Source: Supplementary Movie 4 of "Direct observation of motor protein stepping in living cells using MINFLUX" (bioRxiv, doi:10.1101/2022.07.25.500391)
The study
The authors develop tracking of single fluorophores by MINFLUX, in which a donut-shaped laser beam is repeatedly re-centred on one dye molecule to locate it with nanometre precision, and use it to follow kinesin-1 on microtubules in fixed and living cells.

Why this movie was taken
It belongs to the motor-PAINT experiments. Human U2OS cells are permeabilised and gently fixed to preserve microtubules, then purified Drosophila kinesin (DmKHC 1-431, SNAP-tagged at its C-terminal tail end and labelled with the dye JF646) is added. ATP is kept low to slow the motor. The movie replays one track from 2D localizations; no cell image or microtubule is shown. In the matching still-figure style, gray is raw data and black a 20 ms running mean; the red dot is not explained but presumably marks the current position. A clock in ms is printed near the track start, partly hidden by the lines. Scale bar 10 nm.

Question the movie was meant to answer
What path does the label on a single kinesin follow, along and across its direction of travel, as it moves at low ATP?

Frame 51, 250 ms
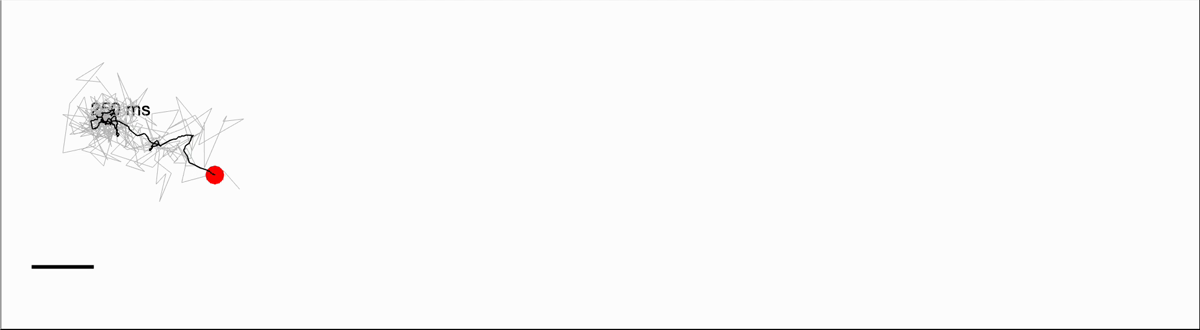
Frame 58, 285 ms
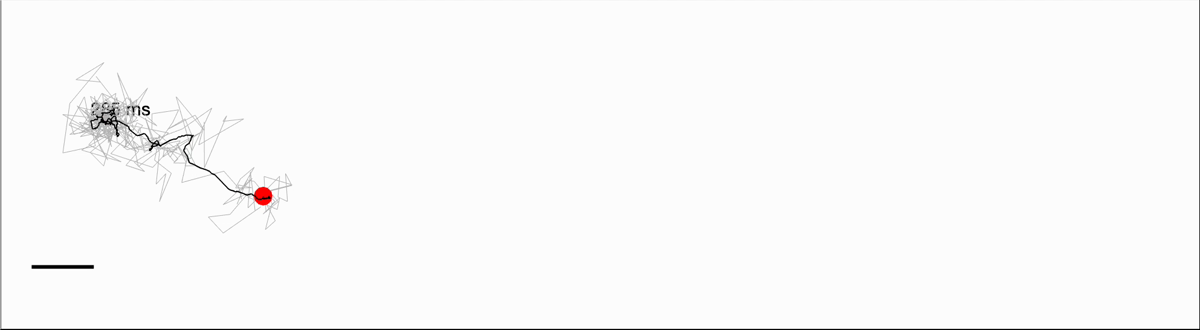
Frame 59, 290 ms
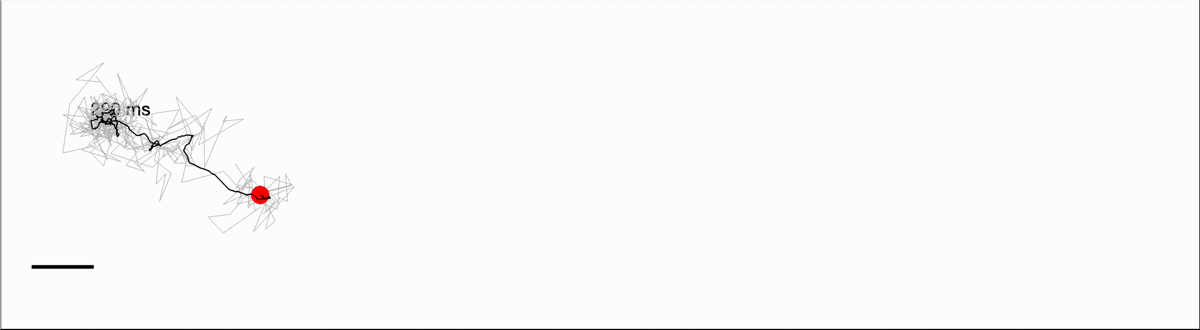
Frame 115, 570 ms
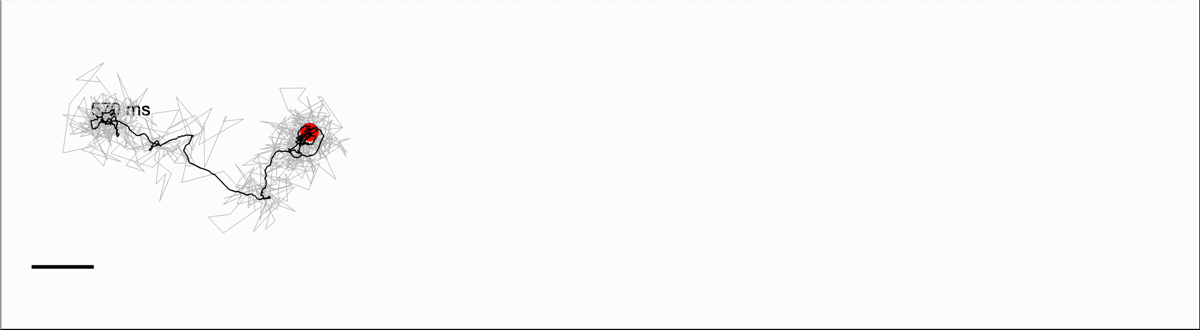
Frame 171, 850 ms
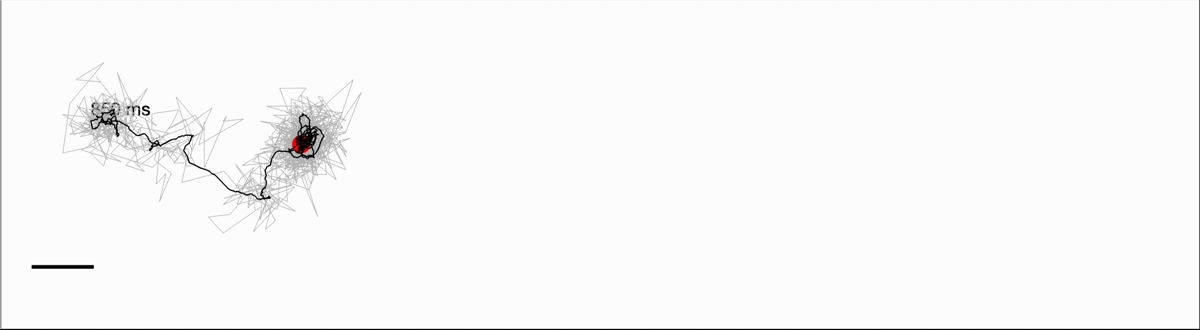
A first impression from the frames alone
All the long waits fall on the same side of the zigzag, as if the motor limps. Seen: the waits of about 150 ms or more (start, about 165 ms; 335-870 ms; about 1020-1170 ms; about 1410-1660 ms; 2210 ms to the end) all have the label in the same phase, on the side where it began. The recognisable dwells on the opposite side (near 270-295, 1175-1225, 1310-1400, 1690-1710, 1800-1865, 1935-2010 and 2125-2200 ms) each last about 90 ms or less. Counting 8 nm dimers gives the same result: the long waits are an even number of dimers apart. Established: limping, meaning alternate fast and slow steps, has been reported for some truncated kinesin homodimers, including Drosophila ones. Inference: if the zigzag reports which head leads, this track could show head identity and waiting time together, with one head phase slower. The notes treated the long waits as random ATP arrival. The sample is small, some same-side dwells are short, and the first and last waits are cut off by the ends of the track.

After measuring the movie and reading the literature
Kinesin's long waits favour every other step
In one track of a walking motor protein all five long pauses (three of them seen from start to finish) fall on even-numbered steps, as if one of its two heads were slower, but five other published zigzag tracks show no significant side preference, so a limp is possible and not established.

Kinesin-1 walks hand over hand. A tail label advances about 8 nm per step, and if it sits off-axis it also zigzags, so its side may tell whose turn it is. The reader saw all long waits on one side and suspected a limp.

What failed or is missing comes first. The decisive test, side against waiting time across zigzag tracks, could only be done by eye on five other tracks in Fig. S2A: none is significant and together they give p = 0.23. The scoring was unblinded and coarse. Raw localizations, other ATP levels and other stalk lengths were unavailable. The pattern in this track was picked after being seen.

Within this one track the pattern is largely there. The dot was followed through 494 frames, and forward position alone fits 20 steps of 7.8 nm. All five waits of 160-585 ms are on even sites; the longest odd dwell is 95 ms. Even dwells average 172 ms, odd 58 ms (p = 0.013). Yet two waits are cut off by the track ends, and the three complete ones alone have a chance probability of 0.21. Without the ends and two longest waits p is 0.22. From site 8 the zigzag and the authors' step marks confirm the phase; earlier it rests partly on counting, and poorer-fitting lattices move some waits to odd sites.

Movie 3, the same motor at low ATP, tests timing but not side. On its better-fitting lattice its seven longest dwells are all even, averaging 746 against 224 ms (p = 0.013). The authors' own fit of that track, read by eye, gives p = 0.014. The effect weakens without 20 ms dwells (p = 0.17) and vanishes on a 7.8 nm lattice (p = 0.73). Of 120 simulated equal-head tracks, 4 reached the movie 4 log ratio and 1 the movie 3 value. Movie 2 shows no effect, but resolves steps poorly.

So what is seen is a parity pattern in dwell times in one track, conditionally in a second. That it reflects head identity, or slower chemistry in one head, is untested. Limping and chance are about equally likely (40% each), with counting error next.

The paper plots these tracks and explains the zigzag by label asymmetry; I found no remark on alternate waits. The nearest paper opened shows unlike kinesin-2 heads limping, and cites limping of kinesin-1 under load. An unloaded identical-headed limp would be a new case of a known kind. Fitting all low-ATP tracks and permuting dwells by side would decide it.

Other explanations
1. Chance, random ATP arrival: about 40%. For: p = 0.21 for complete waits; weakens to p = 0.22 without ends and top two; 0 of 5 other zigzag tracks. Against: movie 3 on its better lattice; low simulation rates.
2. Step-counting artefact (missed or merged short dwells, lattice choice, drift): about 15%. For: parity depends on spacing in movie 3 and partly in movie 4. Against: from site 8 the zigzag and the authors' step marks agree with the count; movie 3's 8.2 nm lattice fits better than 7.8 nm (log-likelihood about -270 against -353).
3. Local cause such as a roadblock: about 5%. For: after the 585 ms wait the label shifts about 4 nm sideways and zigzags little. Against: does not predict even spacing of the other waits. No microtubule is shown, so it is untested.

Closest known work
Nearest opened: PMC6788457 (passages), two-colour tracking of heterodimeric kinesin-2, whose two heads have different dwell times. It states that kinesin-1 limping could be enforced under load but had not been resolved with full-length wild-type motors during unperturbed stepping. Same: alternating head dwells. Differs: unlike heads, head labels.
PMC11136979 (passages): MINFLUX of truncated kinesin-1 in fixed neurites, with label-dependent asymmetric substeps and sideways displacements. Same method, related zigzag; the keyword search showed nothing on limping.
PMC1523256 (Asbury, Fehr and Block 2003): not available. From memory, limping of truncated Drosophila homodimers in an optical trap, stronger with short stalks; untested here.
Left as new, if real: a limp in a dye-labelled, unloaded, truncated homodimer, read from sideways position. I cannot exclude that later MINFLUX papers outside the open collection report it.

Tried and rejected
Other lattices: 7.6 and 8.2 nm on movie 4 shift some parities; 7.8 nm on movie 3 removes the effect. Movie 2: ratio 1.04-1.11, p above 0.5; about 80 sites with poorly resolved steps, so this null is weak. Fig. S2A by eye, five tracks: p = 0.27, 1.0, 0.38, 0.64, 0.41, with the denser side differing between tracks. Simulated fourfold limps reached the observed log ratio in 62% (movie 4) and 38% (movie 3) of 40 runs, so the method can detect a strong limp but misses weaker ones. Fig. 1H was looked at, not measured. Long waits at multiples of four sites: post hoc, not pursued. First movie 3 run failed on missing dots and was repeated.

